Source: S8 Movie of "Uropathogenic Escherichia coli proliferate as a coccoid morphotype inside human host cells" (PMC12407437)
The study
The authors infect cultured human bladder epithelial cells (PD07i) with the uropathogenic E. coli strain UTI89 and use live fluorescence microscopy to follow bacterial shape, division proteins and chromosomes inside the host cells, with extracellular bacteria for comparison.

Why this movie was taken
In the infection assay, the antibiotic gentamicin is added to the medium before imaging. This movie films extracellular UTI89 in EpiLife growth medium with 50 µg/ml gentamicin, as a check on the assay. Magenta is HupA-RFP, a DNA-binding marker of the nucleoid (bacterial chromosome); green is FtsZ-mNeonGreen, a label on the division protein FtsZ, which can form a ring at the division site. Single merged panel, HILO illumination, 37 °C. Imaging began less than 10 min after gentamicin was added. The printed clock runs from 0 to 273 min over 40 frames (about 7 min apart). Scale bar 4 µm. The caption does not say whether bladder cells are in the dish; none are labelled.

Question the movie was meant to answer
What happens to growth, division, the chromosome and FtsZ in extracellular bacteria exposed to gentamicin?

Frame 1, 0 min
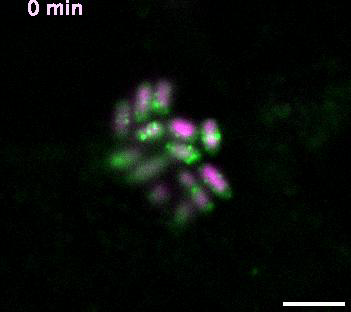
Fourteen short UTI89 rods lie in a loose cluster, the flattest-lying ones roughly 2-3 µm long, carrying labels for chromosome and division machinery. HupA-RFP coats the DNA, so it marks the nucleoid. FtsZ is a tubulin-like GTPase; in growing E. coli, the Min system and nucleoid occlusion guide it into a midcell ring between segregating chromosomes, where it directs septum building. Gentamicin threatens this cycle upstream: it binds the 30S ribosomal subunit and causes misreading, and the faulty proteins can damage the envelope. Membrane potential is widely thought to drive its entry, but one E. coli study found uptake without it (PMC7406350). The test is whether these exposed cells can still elongate, segregate DNA and divide.

Under 10 minutes into exposure, the rods remain intact. Nucleoids still fill about two-thirds of the length of the rightmost and lower-right cells, and FtsZ often sits in patches at the ends, beyond the DNA. Clear midcell bands are scarce: one cell has FtsZ flanking its middle, and in the lower group a focus lies between two nucleoids lying end to end, possibly a division site or the junction of two sisters. The patches could be early drug stress or the state before treatment; one frame cannot separate these. Blurred rods are probably out of focus, so their dimness says little about protein level.

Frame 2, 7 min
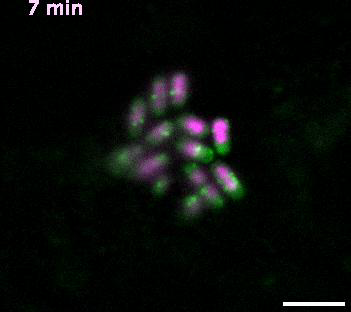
The bacteria are reorganising FtsZ without visibly growing or dividing: the same rods can be followed, at about the same length, and none has pinched. The rightmost cell had FtsZ flanking its middle; now its nucleoid fills one end and smooth FtsZ signal caps the other, so that flanking signal was probably not a committed division ring. In its central neighbour, bright patches have given way to a more even polar zone plus a spot beside the DNA. The two uppermost cells have lost their strong end patches and keep only small spots nearer midcell.

FtsZ filaments normally exchange subunits within seconds, so rearrangement over 7 minutes is expected and shows the protein is not locked in place. The smooth caps may be unassembled FtsZ in DNA-free cytoplasm. Blocked translation can compact nucleoids, which would enlarge such zones, but stronger HupA-RFP in some cells may partly reflect focus. Seven minutes is too short to conclude that growth has stopped.

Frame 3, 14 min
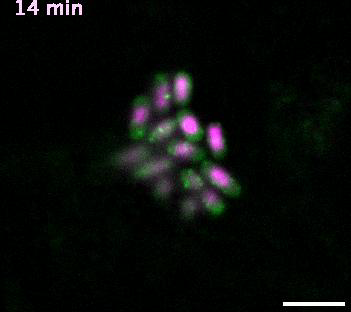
The chromosomes appear to be condensing toward the cell centre while FtsZ spreads into the DNA-free cytoplasm around them. In the lower-right cell, a two-lobed nucleoid about 1.9 µm long, flanked by FtsZ spots, is now one smooth oval of about 1.4 µm, and the spots have given way to a diffuse rim. The upper-left cell's nucleoid is a short central mass with FtsZ at both ends. This fits early translation arrest: with chloramphenicol, another ribosome inhibitor, nucleoids contract within minutes, probably because they lose the membrane-protein synthesis that tethers DNA to the envelope (PMC4488752). Gentamicin could act the same way, although tilting or refocusing could also hide a cleft between lobes.

In the lower group, the two cells that lay end to end around an FtsZ focus now have a dark gap between them. If they were sisters, a division already under way before imaging may have finished here; two separate neighbours could also have shifted apart.

FtsZ assembly is not lost everywhere, since one upper cell keeps a spot beside its DNA, but no clear midcell ring has formed. The rightmost cell's large FtsZ cap has shrunk, so it was not a stable polar store. No rod has clearly lengthened.

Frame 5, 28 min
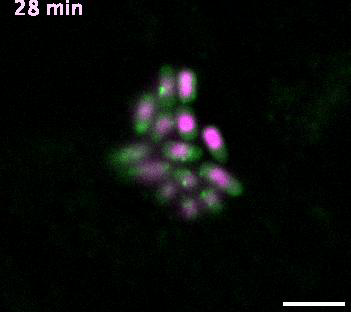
The bacteria are holding at one stage of the cell cycle: after 28 minutes the same rods remain, none has divided, and none has clearly lengthened. Most nucleoids are still single compact masses, which continues to fit blocked protein synthesis, although the upper-right cell's nucleoid remains elongated, so condensation is uneven.

FtsZ is still dynamic. In the lower-right cell, patches brightened at both DNA-free ends and then smoothed into diffuse caps. An upper cell lost its spot beside the DNA, then gained a brighter one on the opposite side, possibly a short-lived cluster or one edge of a partial ring seen after the cell rolled. These cells therefore probably still have GTP to drive FtsZ turnover, but assembly is not maturing into a constricting ring.

The rightmost cell's FtsZ cap has returned opposite its nucleoid, so its earlier shrinkage was reversible or partly due to tilt.

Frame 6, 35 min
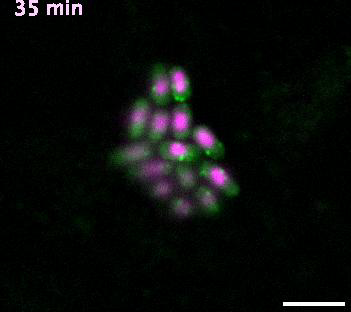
FtsZ is assembling again, but at the borders of the compacted chromosomes and at a pole rather than in mature midcell rings. In the rightmost cell, the smooth FtsZ cap now has two spots on opposite sides of the cell, just beyond the nucleoid. They could be the edges of a ring or two separate clusters. The upper-right cell has gained bright FtsZ spots at the pole its DNA no longer fills, while its upper-left neighbour's strong spot has faded. Min normally discourages polar assembly, so that placement may reflect weakened Min control or simply which DNA-free space is available; this frame cannot say.

Condensation has reached cells that lagged: the upper-right nucleoid is shorter than at 28 min, and the lower-right one has drawn into a compact oval between FtsZ-filled ends. Tilt may contribute, but the trend fits continued translation arrest. No cell has constricted or clearly lengthened, so FtsZ polymerisation still isn't leading to division.

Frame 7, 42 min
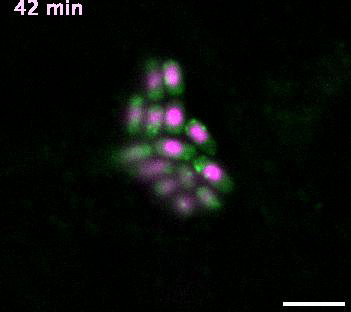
FtsZ clusters are being taken apart and rebuilt at new sites within 7 minutes. The rightmost cell of earlier notes has lost the two spots beyond its nucleoid and now has spots around the opposite end, so the pair was not a lasting ring. The upper-right cell's bright polar spots, and those beside the DNA in the central cell, have melted into diffuse caps, while the lower-right cell has built a bright cluster between its nucleoid and one pole.

I suggested polar FtsZ might mean weakened Min control. Such short-lived clusters could also arise with Min still sweeping between poles, because in other E. coli work FtsZ without a stable ring shifts in opposition to Min. The drug itself may disturb that sweep: in E. coli, gentamicin lengthened MinD oscillations, normally about 40 s at room temperature, or halted them, depending on divalent cations (PMC2749335). Frames 7 minutes apart resolve neither a normal nor a slowed cycle.

The brightest nucleoids are rounder, and the rightmost cell's is now about 1.2 µm long against 1.7 µm at the start and leaves space at both ends, consistent with continued compaction. No cell has constricted or clearly lengthened.

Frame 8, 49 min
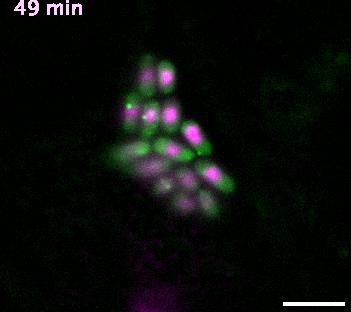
FtsZ has moved from one end of the cell to the other in two neighbouring bacteria. The lower-right cell has lost the bright cluster at its inner pole, and a smooth FtsZ cap now fills its outer pole. The rightmost cell of earlier notes has lost the spots around its upper end, while its opposite pole has brightened and carries a small spot. These reversals add support to the idea that Min still moves between poles and shifts FtsZ assembly away from itself, although unguided turnover or cell tilt could look similar at this sampling.

In the middle row, the leftmost cell has assembled a compact FtsZ focus at its nucleoid's edge, and its neighbour has one beside the DNA, but neither forms a band across the cell. Nucleoids remain single masses. The rightmost cell's nucleoid looks oval again and nearer one end, so its apparent compaction at 42 min was probably partly orientation. No cell has constricted or clearly lengthened.

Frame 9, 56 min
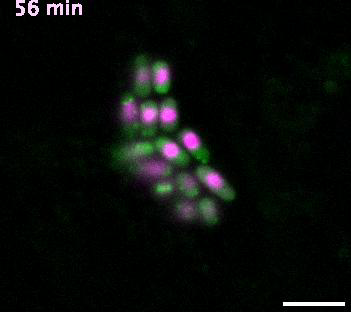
Most cells are still turning FtsZ over without building a division ring, and one now shows a possible exception. A small, previously blurred cell in the lower group has a bright FtsZ bar about one cell width long, where it had only a faint spot. This could be a ring seen edge-on, but the cell looks short and probably tilted, so the bar could also be a cluster; one frame is not evidence of division.

Elsewhere, both FtsZ foci in the middle row are gone, and the leftmost cell has weaker spots nearer its pole instead. The upper-right cell's FtsZ now favours its lower pole, while the lower-right cell's polar cap has evened out between both ends. These shifts still fit Min-guided redistribution, though focus may contribute.

The central cell's nucleoid looks rounder and brighter, as do two in the middle row, consistent with continued compaction; sharper focus could explain some of the brightness. No cell has clearly lengthened or constricted.

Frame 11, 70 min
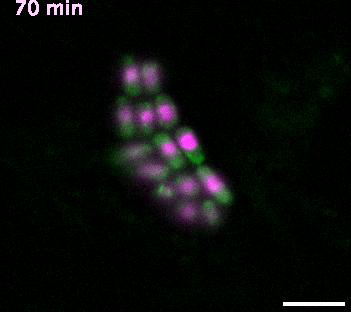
The bacteria remain arrested: the same fourteen rods persist after 70 minutes, none constricted or clearly longer. In the study's companion movie of this strain before gentamicin, one rod's midcell FtsZ ring closes and the rod splits within about 10 minutes, and most nucleoids segregate within 35, so the standstill here is not normal for these bacteria.

FtsZ still assembles and comes apart. The small lower cell's bar shrank to a focus and then to weak spots, so it was probably a transient cluster rather than a committed ring. The central cell built bright clusters at its lower pole, which dispersed within 7 minutes into diffuse caps at both ends. Its right-hand neighbour's cap dimmed and then brightened again. This turnover implies that GTP remains available, and existing FtsZ would suffice without new synthesis. Stable rings may fail because growth and chromosome segregation have stalled.

Nucleoids remain single compact masses. The two uppermost cells traded HupA-RFP brightness, probably through focus or tilt, so this doesn't show DNA loss or further condensation.

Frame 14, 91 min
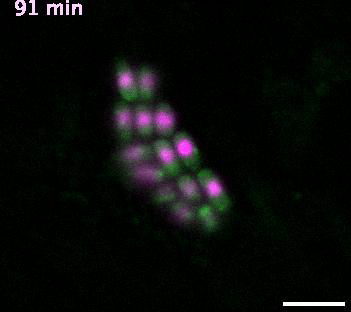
The bacteria remain arrested at 91 minutes, and their FtsZ clusters still don't last long enough to support division. The central cell forms a small spot beside its DNA at 77 minutes and loses it by 84. Its neighbour in the lower group then builds two bright spots side by side just beyond its nucleoid, possibly the edges of a partial ring, but only weak, diffuse signal remains 7 minutes later. A dividing E. coli normally keeps its ring long enough to recruit septum-building enzymes, so these are probably failed assemblies.

The rightmost cell's strong FtsZ cap has faded to a weak rim, while the lower-right cell's FtsZ, previously stronger at the outer pole, now fills both ends. Redistribution therefore continues, though focus or bleaching could contribute to the fading.

Nucleoids stay single and compact, with no clear new condensation, segregation or lengthening, and all fourteen rods remain.

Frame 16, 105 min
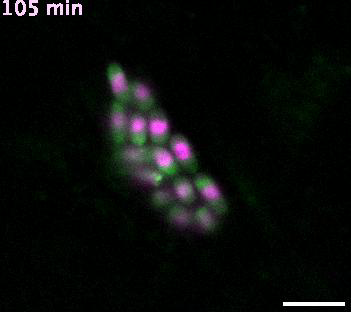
The bacteria are still arrested and still moving FtsZ between their ends. The uppermost-left cell's FtsZ, stronger at its lower pole at 91 minutes, now caps the opposite pole. The lower-right cell has gone from filling both ends to favouring its inner pole. Min patterning driven by remaining ATP could cause such reversals, but Min isn't labelled, and gentamicin is known to slow or freeze MinD oscillation in E. coli (PMC2749335), so slowed Min, unguided FtsZ turnover and tilt all remain possible.

Clusters also still form. The middle cell of the row of three builds a compact polar focus by 98 minutes, which then spreads into a cap. One blurred cell behaves differently: the faint spot at its end beside the central cell brightens and is still there at 105 minutes. It may be a longer-lived cluster or one rebuilt between frames, but its end position doesn't indicate a midcell ring.

All fourteen rods remain, with single compact nucleoids and no constriction. The uppermost-left cell looks longer, probably because it has tilted into focus as the group shifted, so I wouldn't read this as growth.

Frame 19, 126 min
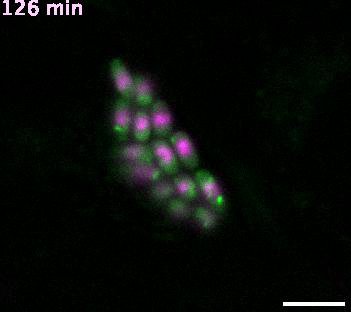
FtsZ is still being assembled and taken apart after two hours of drug, sometimes into compact clusters, but the cells remain arrested. In the leftmost cell of the row of three, FtsZ favours the lower end, then forms a spot just above the nucleoid by 119 minutes; 7 minutes later that spot is gone and a short bar lies just below the DNA. The lower-right cell's FtsZ moves from its inner to its outer pole and back, and by 126 minutes a very bright focus sits at the nucleoid's outer edge while the inner cap remains. This could be one edge of a ring, but no matching spot appears across the cell, so a cluster is likelier.

The blurred cell's end spot weakens at 119 minutes and returns, favouring repeated assembly at one site over a stable cluster, although focus could contribute.

All fourteen rods persist without constriction or clear growth. Their nucleoids remain single; the central one's change from round to oval probably reflects tilt.

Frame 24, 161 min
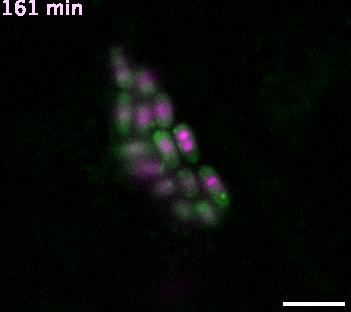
The bacteria remain arrested at 161 minutes, though one chromosome now shows two lobes. In the central cell's right-hand neighbour, the nucleoid is a single oval until 154 minutes, then two touching masses at 161. Its cell has not lengthened and no FtsZ band lies between the lobes, so this is probably not segregation leading to division. Sister lobes already present may have been resolved by sharper focus or a roll; my "single" nucleoids may therefore include unresolved pairs.

FtsZ still assembles. The lower-right cell's bright outer focus becomes a small group of spots by 133 minutes, shrinks, disperses into a cap by 154, then regains a spot, so I favour repeated clustering at that end over a ring. The central cell's FtsZ shifts strongly to its upper pole by 161. The leftmost row cell's bar vanished within 7 minutes, and the blurred cell's end spot fades after 140.

All fourteen rods persist without constriction. Dimming in the upper cells may be focus or bleaching, not protein loss.

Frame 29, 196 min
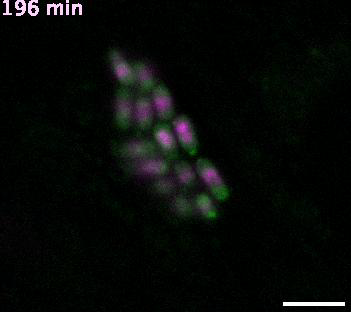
The arrested cells are still rearranging FtsZ after more than three hours of drug. The central cell's FtsZ leaves its upper pole, forms bright spots at the lower pole by 175 minutes, then returns to the upper side. The lower-right cell shifts from its inner to its outer end, where a bright cap builds by 189 minutes. Below it, a bottom cell assembles an intense focus near midcell at 189 minutes, but 7 minutes later that is gone and a cluster sits at its outer pole, so it was not a lasting ring. In other bacterial work, depolarisation mislocalises MinD, so Min-driven shifts would imply some membrane potential; but gentamicin can itself slow or stop Min (PMC2749335), so these shifts are no voltage readout.

The neighbour's nucleoid is loosening along the cell: its two lobes persist at 168 minutes, become one bright mass with a dim tail at 175, and separate again by 189. The nucleoid now spans about 1.4-1.5 µm, against 1.1-1.25 µm before 161, inside an unchanged 2.7 µm rod with no FtsZ band between the lobes. This looks more like relaxation than segregation leading to division, though a roll could hide or reveal the cleft. That cell also gains a small FtsZ spot at its lower tip at 175, 189 and 196 minutes.

All fourteen rods remain and keep their labelled proteins, so none has visibly lysed, but this does not show that they could regrow.

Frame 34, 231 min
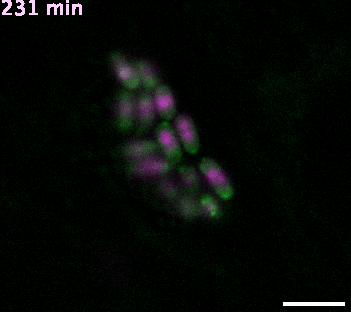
The arrested bacteria still hold FtsZ that can assemble nearly four hours into gentamicin. The bottom cell's outer-pole cluster disperses by 203 minutes, and its FtsZ stays diffuse until an intense focus forms at the opposite end at 224; by 231 that has given way to weaker spots. The central cell's right-hand neighbour builds a bright spot at 210 and 217 minutes on the same tip that held small spots before, and this then fades into a smoother cap. Gentamicin's misread proteins could aggregate at poles, but clusters that dissolve and re-form are more likely reversible FtsZ assemblies. If translation is blocked, this is mostly old protein, so proteolysis has probably not exhausted the pool.

The lower-right cell's FtsZ goes from favouring its outer pole to occupying both ends, and the central cell's balance also shifts, so redistribution continues.

Some chromosomes are no longer as compact. The neighbour's nucleoid reaches about 1.6 µm and the lower-right cell's 1.6-1.7 µm by 224 minutes, close to their lengths at the start, and the central cell's lengthens to 1.3-1.5 µm, while the rightmost row cell's stays near 1.1 µm. The rods themselves have not lengthened, constricted or visibly lysed, and all fourteen remain.

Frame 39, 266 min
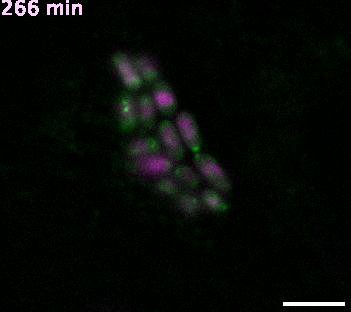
The arrested bacteria are still turning FtsZ over after more than four hours of drug, but one polar focus now lasts longer than most. In the central cell's right-hand neighbour, the cap sharpens into a tip focus by 238 minutes, and that focus is present in every frame through 266, at the tip where spots formed and faded earlier. Repeated assembly at one favoured pole or a stable cluster or aggregate that was briefly out of focus could both explain it.

Elsewhere clusters stay brief. The blurred cell beside the central one lights up with a focus at its far end at 252 minutes, loses it by 259, and has a spot at the opposite end by 266. The leftmost row cell suddenly gains spots over its nucleoid, and the lower-right cell's FtsZ leaves its outer pole. Such shifts suggest that some cells retain the energy for FtsZ turnover; they do not show whether Min still works.

All fourteen rods remain, without constriction or clear lengthening. The central cell and its neighbour hold extended nucleoids of about 1.6 µm, whereas the rightmost row cell's stays compact. HupA-RFP dims across the cluster, more likely from bleaching that blocked synthesis cannot replace than from DNA loss.

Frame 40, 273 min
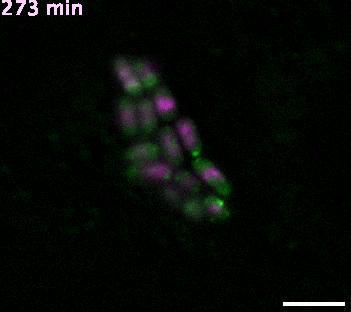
The bacteria end the movie still arrested, yet with FtsZ that can be rearranged after 273 minutes of imaging in gentamicin. The leftmost row cell loses the spots over its nucleoid within 7 minutes, leaving diffuse FtsZ at both ends, and the blurred cell's end spot spreads out likewise. The lower-right cell refills both DNA-free ends, while the bottom cell's outer-pole signal weakens and an intense focus appears beside its nucleoid. That focus has no partner across the cell, so it is probably another cluster. The central cell's right-hand neighbour keeps its tip focus, so a stable cluster or a repeatedly used pole remains likely there.

All fourteen rods remain, without constriction, clear lengthening or visible lysis. Their chromosomes differ: the central cell and its neighbour have extended nucleoids, while the lower-right and rightmost row cells have compact ones. Across the movie, division fails although FtsZ can still assemble, consistent with blocked protein synthesis stalling growth and chromosome segregation. The companion movie of this strain before gentamicin shows segregation and division within 35 minutes, which supports the drug as the cause. Without washout, nothing here shows whether these bacteria are dying or could recover.

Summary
In growing E. coli, protein synthesis supports elongation and chromosome segregation, while Min and nucleoid occlusion guide FtsZ into a midcell ring. Gentamicin disrupts this upstream by causing ribosomal misreading. All fourteen UTI89 rods persist from 0 to 273 min without constriction, clear lengthening or visible lysis; at most, one end-to-end pair finishes separating in the first 14 min. Between 0 and 42 min, nucleoids draw away from the poles (about 1.7 to 1.2 µm in the central cell's right-hand neighbour), and FtsZ spreads into the DNA-free ends, consistent with translation arrest. FtsZ keeps rearranging: bright clusters appear and disperse within 7 minutes (for example 35-42 and 189-196 min), and caps shift between ends (42-49 and 91-105 min), but no lasting midcell ring forms. Compaction does not last everywhere: from 161 min nucleoids lengthen again in three clearly seen cells while their rods do not. Both markers fade steadily after 105 min, HupA-RFP to about half, probably by bleaching without new synthesis.

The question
The movie answers clearly for growth and division, and partly for the chromosome and FtsZ. The same fourteen rods are present throughout, so division stopped and net growth was negligible. Nucleoids compact by 35-70 min, then some extend again without segregating; the two lobes in one cell at 161 min merge and reappear by 189 with no FtsZ ring between them. FtsZ remains present and mobile but forms transient clusters and caps. The companion movie of the strain before gentamicin shows the contrast: a midcell ring closes and its rod splits within about 10 min, and by 35 min most nucleoids have segregated with FtsZ foci between them. That supports the drug as the cause, though these are different cells. Tilt and focus limit reading of single cells, and without washout the movie cannot show whether the cells could recover.

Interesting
1. FtsZ switches ends in arrested cells, even after three hours. Min oscillation may persist, but gentamicin slows or halts MinD oscillation in E. coli (PMC2749335), so slowed Min or unguided turnover may explain it. Moderately sure of the redistribution, unsure of Min: image labelled MinD every few seconds with a voltage dye, and compare a Min mutant.

2. The central cell's right-hand neighbour forms FtsZ spots at one tip at 175-217 min and again in every frame from 238 to 273. This could be repeated assembly at a favoured pole, or an aggregate perhaps joined to misfolded protein. Low confidence from one cell: photobleach the focus to measure exchange, and co-label the aggregate marker IbpA.

3. That cell's nucleoid extends again to about 1.6 µm from 161 min, as do the lower-right cell's from about 203 (compact again at 273) and the central cell's from about 210, while the rightmost row cell's stays compact. Nucleoid width did not grow, which argues against blur, but tilt could contribute. Aminoglycosides dissociate ribosomes (PMC7406350), and free subunits mixing with DNA are proposed to expand nucleoids after rifampicin (PMC4488752), so late ribosome loss is one guess. Moderate confidence in the lengthening, low in the cause: take z-stacks with a ribosome label, and compare gentamicin with chloramphenicol and rifampicin.

